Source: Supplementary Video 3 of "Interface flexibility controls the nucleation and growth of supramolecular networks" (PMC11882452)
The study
The authors build three-armed DNA tiles ("three-point stars", 3PS) that bind one another only through weak stacking of the blunt DNA ends at their arm tips. They vary arm length (short, 2 helical turns; long, 2.5 turns) and the terminal base pairs (TATA, GCTA or GCGC, from weaker to stronger stacking), and test how these affect assembly on a surface.

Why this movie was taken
It is one of six real-time recordings, one per tile design; this one is the short tile with GCTA ends. There are no cells: purified DNA (about 6 nM for short tiles, 10 mM magnesium acetate) was injected over bare mica and imaged immediately by high-speed atomic force microscopy (photothermal off-resonance tapping), with tiles continuing to adsorb from solution. Colour is height: dark is background (0 nm), bright is DNA (about 2 nm). Single panel. Stated imaging rate about 0.4 frames per second; the file appears to contain repeated frames. No clock or scale bar is visible in the frames seen.

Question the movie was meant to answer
How do the tiles on the surface become arranged over time, and how do any assemblies change?

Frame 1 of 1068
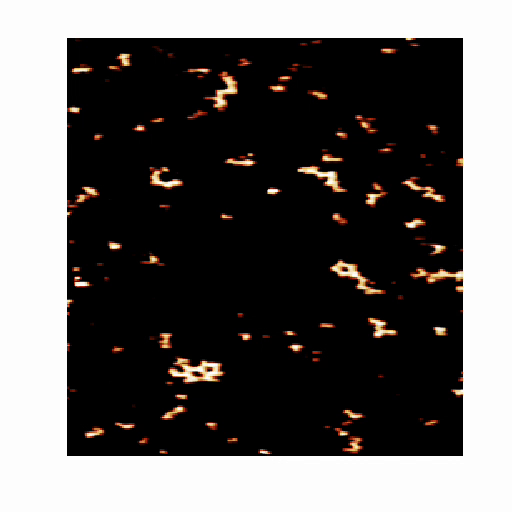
Each three-point star is a DNA tile with three double-helical arms, and it joins neighbours only where the blunt ends of two arms stack base pair on base pair. Magnesium ions bridge the DNA backbone to the negatively charged mica. Larger DNA origami blocks joined by blunt ends diffuse and re-stack on mica once monovalent salt weakens that hold (PMC5312864), so these much smaller tiles can probably slide and rotate while adsorbed. A single stack is weak and should break readily, but a tile held by two or three partners is harder to lose. With three arms roughly 120° apart, six tiles can close a hexagonal ring, and shared rings would make a honeycomb; flexible arms could also allow five- or seven-membered rings. The movie probes whether GCTA ends, of intermediate strength, bind long enough to build order yet let go often enough to correct mistakes.

At this moment the surface is sparsely covered and assembly has just begun. Most DNA is in isolated tiles or small oligomers, many appearing as short streaks, probably because they move between scan lines. Some tiles have already joined into bent chains, and one forms an open arc, possibly an unfinished ring. Closed rings exist too: one carries a tail of tiles, and a compact cluster holds adjoining rings, a possible nucleus for a lattice. Whether these last, one frame cannot say.

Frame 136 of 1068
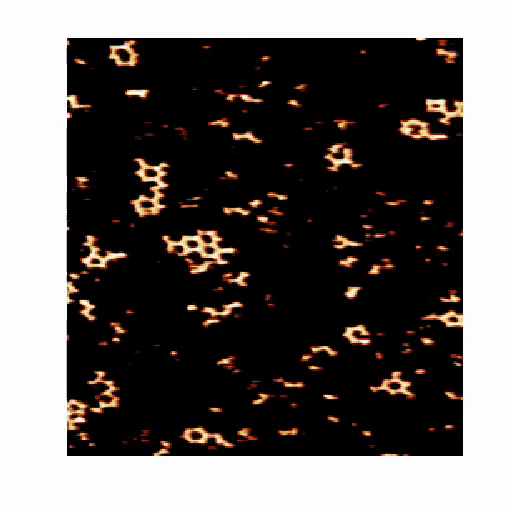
Tiles are now closing into rings, and some rings are fusing into a small honeycomb island. Closed rings have risen from one or two to about ten, while the scatter of single tiles and short oligomers keeps roughly the same coverage, so adsorption probably refills the mobile pool as islands draw on it. A tile in a lone ring stacks through two arms and points its third outward, and these spokes show on several isolated rings, each a free blunt end that can catch another tile.

The largest island, left of centre, goes back to a small ring pair present there by about frame 60. That pair opened into chains, reclosed as two rings with a tail, and then gained rings one after another to about four. Where rings share an edge, tiles can use all three arms, so losing one stack need not release them. The two-ring cluster of the first frame had no such success: it opened into a bent chain within a few scans and shrank away, so it did not found this island.

Elsewhere two rings are joined by a chain. Ring sizes vary: about two in five enclose a clearly smaller area, near the ratio expected for five rather than six tiles, so arm flexibility probably tolerates strained closures.

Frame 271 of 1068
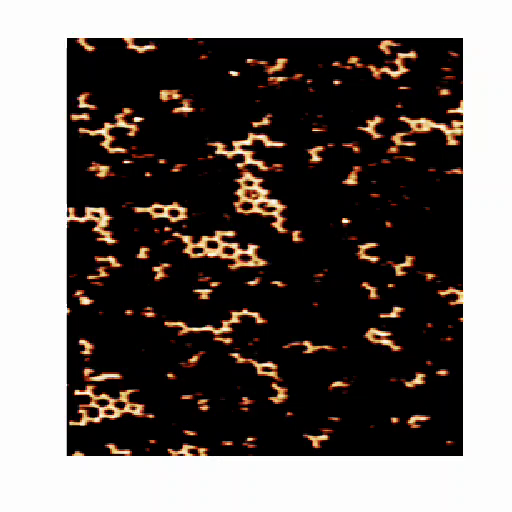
The honeycomb islands are now growing and remodelling together: their rings persist while tiles at the edges come and go, and the field as a whole has gone from about ten closed rings to about sixteen. The central island keeps a core of fused rings, but it loses its lower arc and stretches from a compact cluster into a row. This is what reversible stacking predicts, since rim tiles hold by one or two stacks and shared-edge tiles by three. The two rings joined by a chain probably fused directly, then lost and regained a ring, so small assemblies still run backward.

To the right of the central island, a ring with a short chain gained tiles and became a column of about four rings; one pore holds material, perhaps a trapped tile. At lower left, a row of about three rings filled in to about five over the last thirty frames, with one partial loss on the way. Most lone rings have gone from their earlier places, whether opened, moved or captured. Longer branched chains now join the mobile pool, probably as adsorption raises tile density.

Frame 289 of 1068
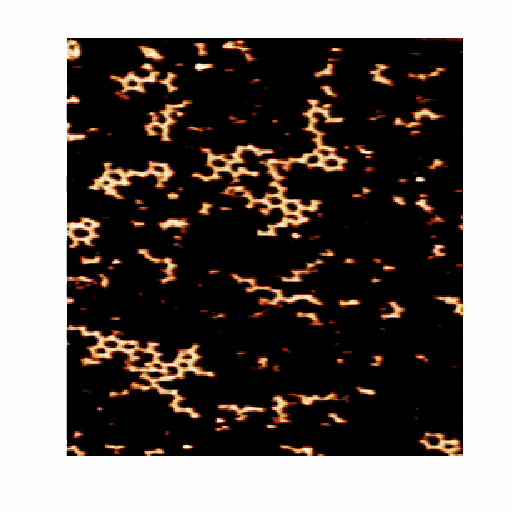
The tiles are still breaking and remaking stacks within seconds, even inside small islands. Before an imaging dropout, the column of rings right of the central island opened at its upper part, closed a larger ring there, and then rearranged into fewer, wider pores. The neighbouring ring pair opened and reformed, though a passing assembly could have contributed. The central island and the lower-left island changed mainly at their edges, which fits tiles with three partners being held longest.

After the dropout the scanned area is displaced, but one common offset brings the pattern back into register, so the islands stayed bound while unseen. The column and the central island are still there, and the ring pair has grown to about four rings. The elongated band at lower left, about seven to nine rings, is the earlier lower-left island fused to an assembly that had lain outside the view, so only part of its length is growth. The branched chains below the central island had closed into a cluster of about five rings when imaging returned, and within one scan they were open chains again. Over the same scan chains tied the central island to the column, suggesting that islands can join through whole oligomers as well as single tiles. Such bridges rest on few stacks, so they may either fill in with rings or snap.

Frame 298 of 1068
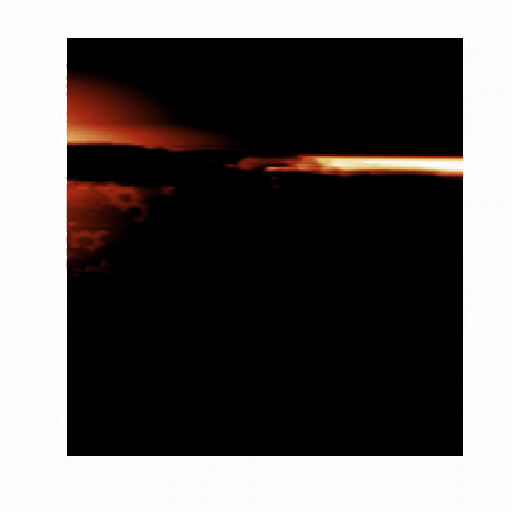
Nothing here suggests that the DNA network has come apart; the tiles are mostly hidden by a height disturbance, probably a tip or baseline fault, since the broad bright bands are far too smooth and extensive to be DNA tiles. The dark areas therefore cannot be read as desorption, and growth cannot be judged.

Where DNA still shows, near the left margin, closed rings remain on the mica. Early in the disturbance, the spoked ring at upper left is still close to its earlier place, with chains attached. Later, a ring lies at the left edge about where the lone spoked ring was, and a closed ring with an adjoining open arc lies near the former chain-linked ring pair. The left-edge ring looked open a moment before, but the faint signal and possible drift leave both its reclosure and its identity uncertain. This is at least compatible with rings outlasting their looser attachments, while the fate of the chain bridges above the centre is unknown.

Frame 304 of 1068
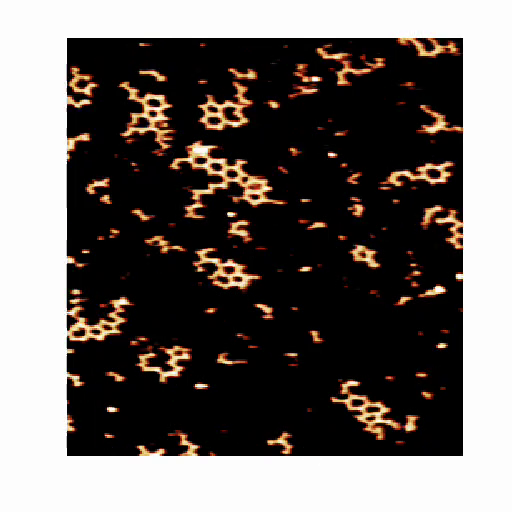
The tiles are still bound to the mica and still swapping partners, so the honeycomb islands survived the height disturbance. The view is again displaced as a whole, and with that offset the islands fall back into register: the long central band is the earlier central island, the small islands above it are the former ring pair and column, and the left-edge row is the end of the lower-left band. The chain bridge that had tied the central island to the column is gone, as expected of a link carried by few stacks, whereas the chains below it have closed into a small island of two or three rings again.

Since the signal returned, islands have kept their places while their stacks rearranged. At the right, a ring in a short chain opened into an arc while its spoked end ring stayed closed. Below it, a bent chain was replaced by a small ring, probably by closing on itself, though mobile tiles could have contributed. The long central band kept its row of fused rings and closed another at its lower end, where an open arm had been. At lower left, a ring with loose arms became one wide, irregular loop, so rearrangement does not always add order. These changes fit fast, reversible stacking. The tall spot at the band's upper end is probably material lying on top of the tiles.

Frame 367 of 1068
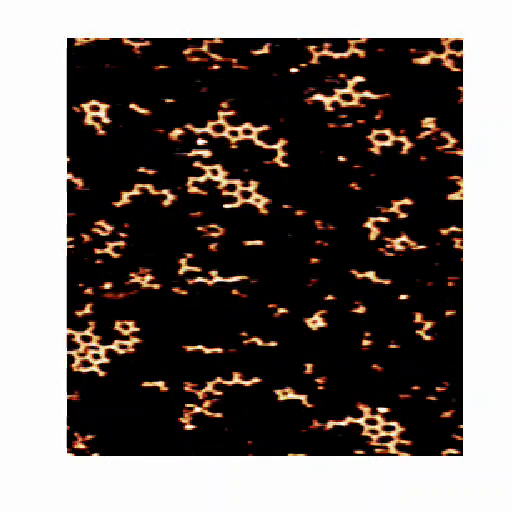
Single honeycomb islands are gaining and losing shape rather than growing steadily, because stacking lets whole rings assemble and fall apart, yet the field as a whole moves forward, from about sixteen closed rings to about twenty-three. The central band first folded into a compact patch of about eight fused rings, burying more tiles in shared edges, then lost rings and now lies as a looser row with about half as many closed. The compact form, though best connected, was therefore not locked in.

Smaller islands fared worse. The three-ring island below centre opened into a chain, an island of similar size re-formed nearby, and only chains remain there now; drifting oligomers may have contributed. The upper-left column shrank to one ring, then an open chain. Meanwhile the lower-left row filled in to about six rings, although the image edge cuts it off, and the lower-right island kept its fused core. Tiles may be passing from failing islands to surviving ones through the mobile pool, but that transfer is not visible. Shared edges thus slow the loss of tiles without preventing a small island from dissolving.

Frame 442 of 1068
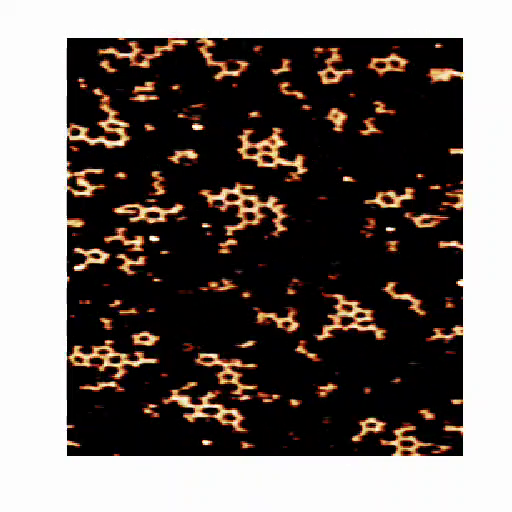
The honeycomb islands now split by persistence: the larger ones keep a core of fused rings while exchanging tiles at their rims, and smaller ones form and dissolve around them. The lower central island recovered from the loose row, packing back to about six rings and holding a compact core before its right flank opened into a dangling arc. Its upper neighbour grew to roughly six rings, then lost some and is compact again at about four.

Below centre, chains closed into a small island, fell back to chains, and then closed rings again. Right of centre, chains and separate rings gathered into a new island of about four fused rings, probably because oligomers docked and then shared edges. The lower-left island lost rings, regained them and is now a shorter row. Losses at lower right are uncertain because that island meets the image edge. Renewed assembly slightly outpaces dissolution, since the field gains about six closed rings over this interval, with core tiles probably retained because several stacks must break together.

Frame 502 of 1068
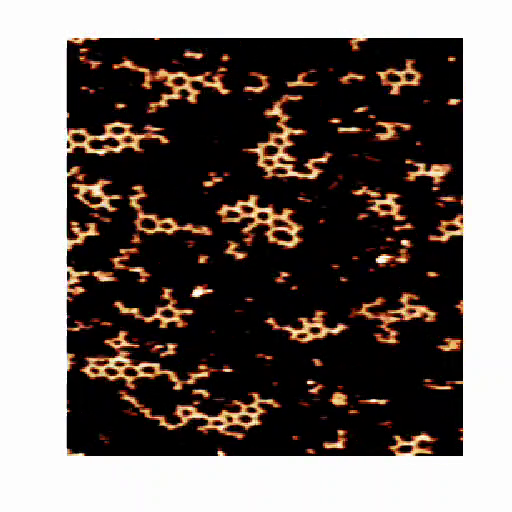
The islands are still trading order for disorder, and even the best-packed one cannot hold its form. The central honeycomb filled in to about eight fused rings, then quickly opened into a loose row and now ends in an unusually wide ring, probably with more than six tiles. Because each stack is weak, several contacts probably broke in succession and closed again in new geometries; a mechanical push from the tip could also contribute.

Other islands moved the opposite way. At the bottom, open loops packed into about six rings trailing a long chain, and the lower-left island lost rings before rebuilding a double row. The upper-left assembly condensed, broke into separate small pieces, then formed a row of about five rings. The four-ring island right of centre opened into chains, leaving only small assemblies nearby. My earlier split by persistence was too neat: large islands persist as sites of assembly, but their cores are repeatedly remodelled.

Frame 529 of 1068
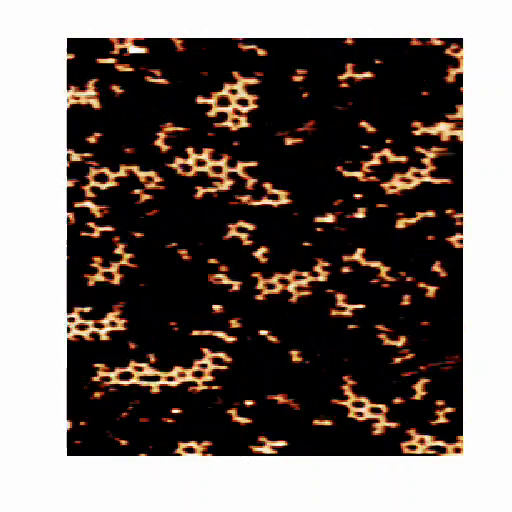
The islands are still remodelling by both single-tile exchange and docking of whole oligomers, and compact forms remain temporary. The chain trailing from the left ring pair joined the central honeycomb, detached, rejoined and broke away again, as expected if such a bridge rests on one or a few stacks. The central island meanwhile lost its wide end ring, and it now has about three or four closed rings with open arms.

The upper central island went the other way, losing its chain-like extensions and packing into about five fused rings that have lasted so far. The lower-left island tightened into a flower of about seven rings, then quickly fell to a short row. At the bottom, the long chain gave way to a row of rings, one pore stretched, probably by incorporation or rearrangement of the chain. Right of centre, chains and a two-ring assembly became a small fused row.

Nearly all assemblies then shifted together up and left, so that displacement is drift of the scan, and losses at the left edge cannot be counted.

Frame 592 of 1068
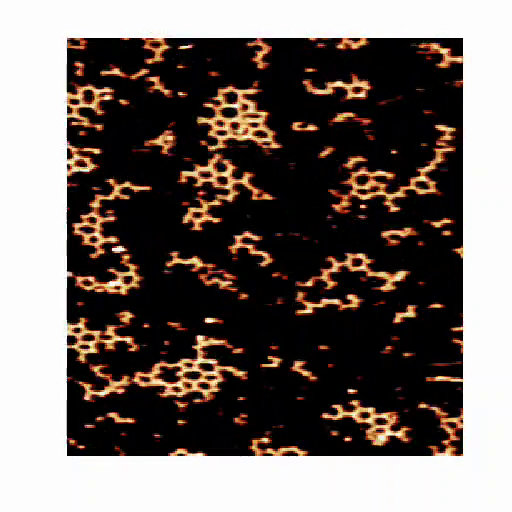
The DNA islands are now growing partly by merging: two small honeycombs that formed side by side have joined into one. The upper central island first shrank to about two or three closed rings while a chain beside it closed into a second cluster. The two then docked and closed their shared boundary, leaving about eight or nine fused rings. The five-ring form I described as lasting therefore did not persist, although the site stayed active.

The central island packed to about seven rings, and around its peak a neck briefly tied it to the upper island. That neck broke within a few scans, formed again and parted once more, and the central island has since opened to about four rings with a dangling tail. One narrow contact evidently cannot hold two islands together, whereas several shared edges can.

The bottom row briefly linked to the lower-left island through a curved bridge, which broke. The row then folded into a compact patch of about eight rings, probably because bending brings free arm tips together and each new shared edge adds stacks. The fused row right of centre lengthened by joining a neighbouring chain, then broke into separate rings and now consists mainly of open chains with one closed ring. Merging thus yields larger islands, but weak stacking still keeps assembly reversible.

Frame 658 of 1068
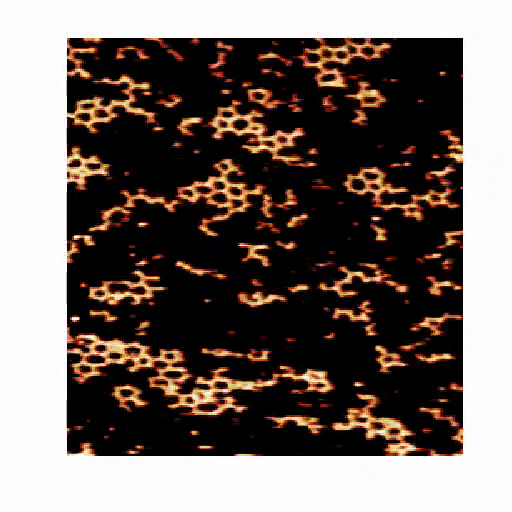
The honeycomb islands at lower left and bottom are now merging, after a bridge between them repeatedly formed and broke. A chain carrying a ring reached across by about frame 609 and parted within a few scans. Over the next thirty frames or so the contact opened and closed almost from scan to scan, at one point leaving a ring pair stranded between the two islands. Only since about frame 647 has it held in every scan, and it is now a nearly continuous band of fused rings. Extra rings in a bridge share the load among more stacks, so one broken contact is less likely to part it; the new tiles probably came from passing oligomers and rearrangement of the islands themselves.

Elsewhere order stayed temporary. The merged upper central island shrank, regained rings, and now has about three fused rings with a looser row attached. The central island joined a long ring-bearing arm, separated from it as it packed tightly, and is now about six rings with a chain again extending left. Right of centre, chains closed into a small cluster, then reopened. The curved left-hand assembly broke up, leaving a short row of rings. Merging therefore enlarges islands without fixing their internal arrangement.

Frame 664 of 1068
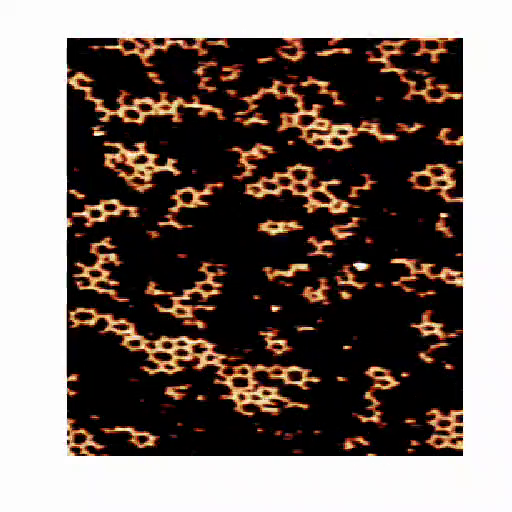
The islands are still capturing and shedding oligomers, and even the new merger at the bottom has just come undone and rejoined. The nearly continuous band parted completely into two fused-ring patches for about one scan, then touched again, and it now pinches to a narrow junction between them. Sharing load among more stacks therefore did not save the bridge, but the two edges stayed close enough for their free blunt ends to find each other again within seconds.

The whole field first shifted together to the right, so the scan area moved: rings newly seen at the left are not growth, and losses at the right edge cannot be judged. Within the tracked area, the central island lost its upper ring, took in a ring on its right, packed tightly, then settled as a diagonal row of about six rings. The chain on its left separated, and a lone ring now lies there.

The upper central island condensed to about six or seven rings, then its upper part opened into chains while the lower rings stayed fused. By contrast, the small trio of rings to the right kept its compact form, perhaps because few free arms altered its edges.

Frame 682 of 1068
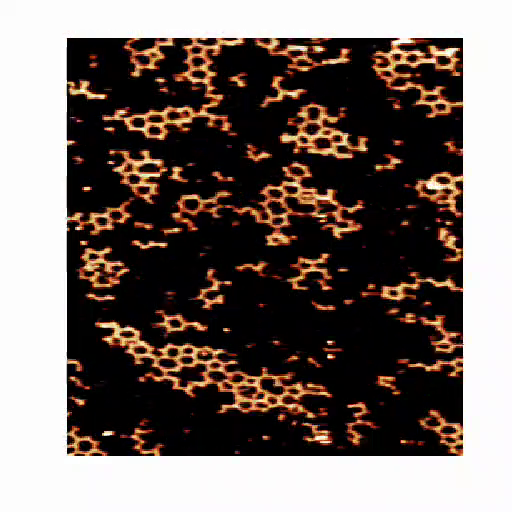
The merged band at the bottom is now consolidating: the narrow junction I described last time has filled into a broad zone of shared rings, joining the two patches into one honeycomb. My conclusion that the merger had not been consolidated described a passing state. Tiles or oligomers probably docked in the notch, where they can stack on several free ends at once, though the patches may also have shifted together. Open gaps remain along the lower edge.

The central island shows that compactness is still reversible. Rings first closed at its right end, then that end loosened while the core packed tightly. The core has since reopened into about six rings with irregular arms, and a thin chain appears to reach the lone ring on its left. One pore looks filled, perhaps by a trapped tile.

The upper central island shed its long chains and tightened into about six or seven rings. Because free ends at its edge can still exchange, this form may not last.

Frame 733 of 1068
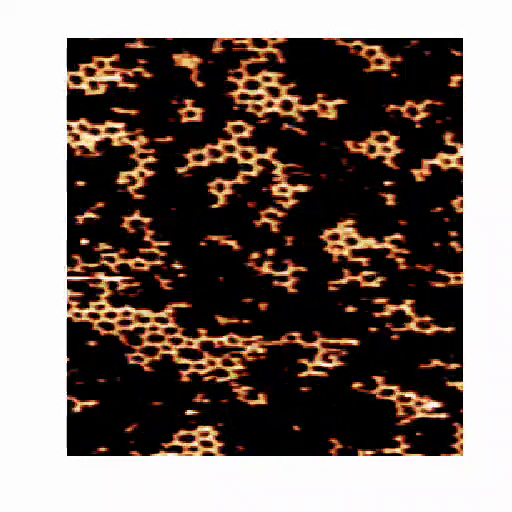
The largest DNA islands are holding together while smaller assemblies still open and reclose, so persistence now seems to grow with the number of fused rings. The whole field first shifted up and left, which is scan drift, so rings newly seen along the bottom are not growth. The long merged band stayed continuous as its edges changed, supporting my view that the junction consolidated. At its right end a cluster approached, separated and is now joined by a thin line, which may be a chain or one dragged along the scan.

The upper central island, probably the same one as before, lengthened into a diagonal double row, then widened to about eight or nine fused rings, with one ring docked by a thin link. The central island did the reverse: its core loosened into short rows and a ring-bearing branch.

Right of centre, fused rings opened into chains and closed again into about three or four. Further up, a compact four-ring cluster lost its lower link yet kept its rings, as expected if a single stack fails first.

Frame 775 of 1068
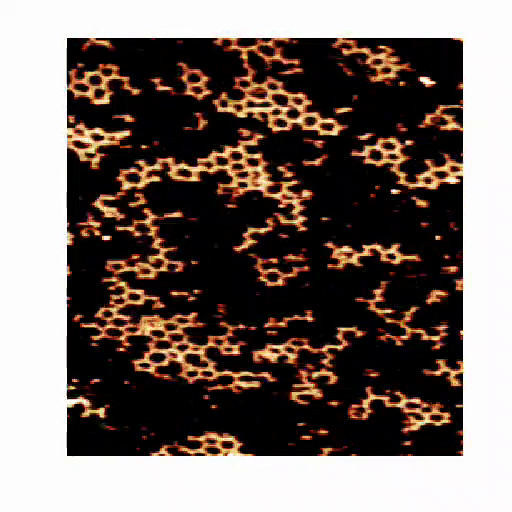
The DNA islands are extending through ring-bearing arms, while even the largest remodels inside. The central island repacked from loose rows into about seven fused rings as its left arm reached and joined a neighbouring assembly. That arm then let go and caught hold again at least three times, each gap lasting about one scan, and it has held since about frame 761; it now carries two separate rings. An arm's free blunt ends probably make it an efficient capture site, and ring closure then adds stacks to the connection.

The central and upper central islands also touched twice, each time for a few scans, before parting. The long lower band thickened into an ordered honeycomb at its left end, which then opened into looser rings and chains. My link between ring number and persistence therefore holds for the island as a whole, not its internal order. The thin line at its right end soon vanished; a later contact with that cluster also parted, and the cluster unravelled into chains.

The upper central island kept its fused core, and a row of rings now extends from its lower right. Right of centre, the small fused cluster opened into a chain, while the compact cluster above now connects through a chain to the island at the right edge.

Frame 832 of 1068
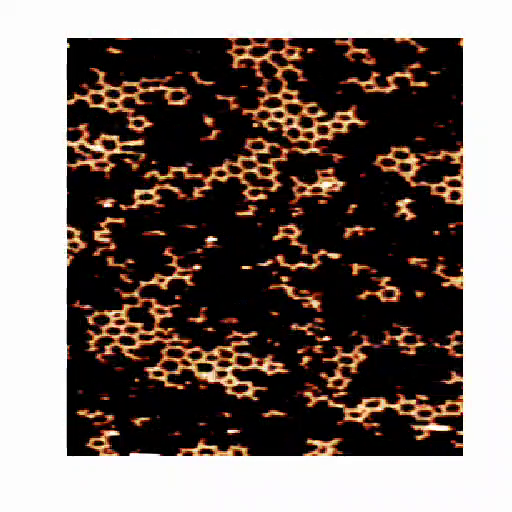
The DNA islands are now sorting by connectivity: the best-fused one tightens while thin arms keep breaking. The upper central island shed its irregular edges and held about ten closely packed rings, without a steady gain in number, and its chain link to the assembly at the upper edge filled in as a ring-bearing bridge that has stayed attached in every scan. Repeated breaking and restacking probably let misfitted tiles find three-partner positions, but smaller and larger pores still sit side by side, so close packing is not yet a uniform hexagonal lattice.

The central island kept a fused core but lost its lower-right arm early. Its left arm thinned to a chain, parted and re-formed, and now consists mainly of open loops with one ring near its end, so the capture I expected of arms has not led to lasting growth there.

The lower band remained broad at first, then narrowed late; its two patches now meet at a slender contact. That contact has nevertheless held in every scan of this interval, which fits the consolidation described earlier. Right of centre, chains kept rearranging, leaving a lone ring and fragments.

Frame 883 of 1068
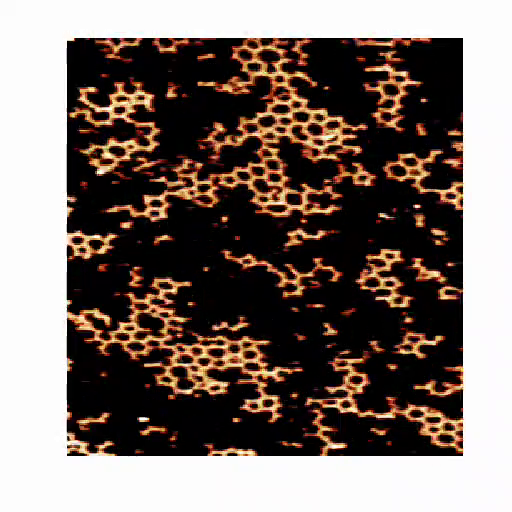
The DNA islands are now connecting into a wider but fragile network, with well-fused patches repairing themselves while the links between them come and go. In the lower band, the right-hand patch packed into a honeycomb of roughly fifteen rings and its slender contact with the left patch broadened. It then loosened again, leaving a wide pore and a two-ring appendage. Even at its tightest the patch mixed smaller and larger pores, so flexible arms probably let it close without being regular.

The upper central island kept its fused core, but its bridge to the assembly above parted for a scan or two on two occasions and re-formed. A ring-bearing arm also reached the compact cluster to its right, thinned to a chain and snapped, leaving a separate small ring between them. Narrow links fail probably because few stacks carry them, although scanning forces may help.

The central island now touches the upper island and, after losing a dangling chain, closed new rings at its lower right. Unlike their earlier brief touches, this contact has lasted the whole interval. Chains at upper right also closed into rings, reopened and closed again, and new rings formed right of centre, so oligomers still seed new islands.

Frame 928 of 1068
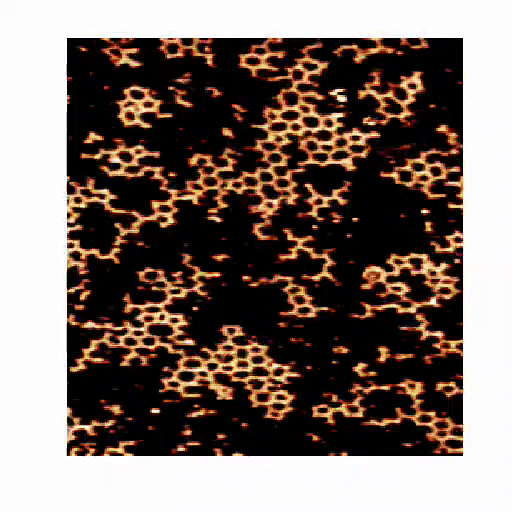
The DNA islands are merging into a larger honeycomb where they share many rings, while longer-range connections remain temporary. The central and upper central islands, which met through a narrow neck, repeatedly rearranged and are now joined by several fused rings. Closing those rings probably secures the contact by giving tiles extra stacking partners. The merger has costs at its margins: the central island's lower-right rings opened, leaving a separate branched fragment and a hooked tail.

Its left arm touched the left-edge assembly, detached, and broke up near its base before reconnecting. It now carries rings again and forks toward two left-edge assemblies around a wide gap, so I dismissed such arms as growth sites too soon, although these links are still thin.

In the lower band, the right-hand patch absorbed its two-ring appendage, alternately packing and loosening. At lower right, a ring-rich cluster joined the corner island, then opened into chains around a broad gap, while chains and rings right of centre gathered into a larger, irregular assembly.

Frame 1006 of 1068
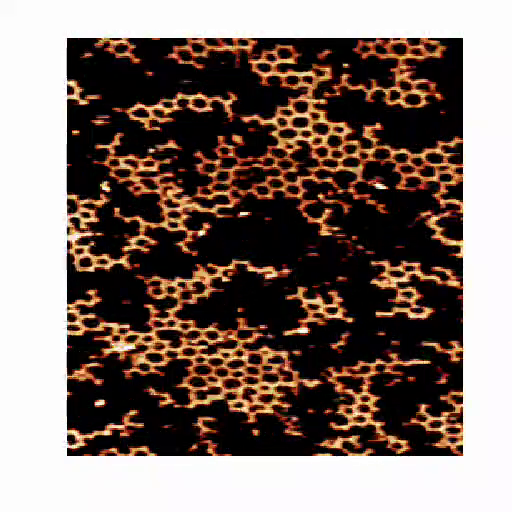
The DNA islands are joining across wider fronts, so honeycomb now spans much of the surface, although links still break on the way. The merged upper and central island thinned on its lower-left side, then refilled there, but the contact between its two halves has not parted in any scan, so their shared rings do appear to secure it. Late in the interval its lower right grew into the right-edge island, previously separate except for one momentary touch, and several rings now connect them.

In the lower band, the right-hand patch packed into roughly twenty rings while its contact with the left patch narrowed without clearly parting. The contact then refilled as a broad zone of shared rings. The patch is dense but not uniform: nearly half its pores belong to the smaller size class. Docked oligomers probably supply rings at such junctions, and continued adsorption may raise the chance of contact.

Thin connections remain changeable: the left patch's upper branch separated, then reattached as a ring-bearing arm. At lower right, the chains around the broad gap reorganised into a branched, ring-bearing assembly, while chains right of centre gave way to a small cluster.

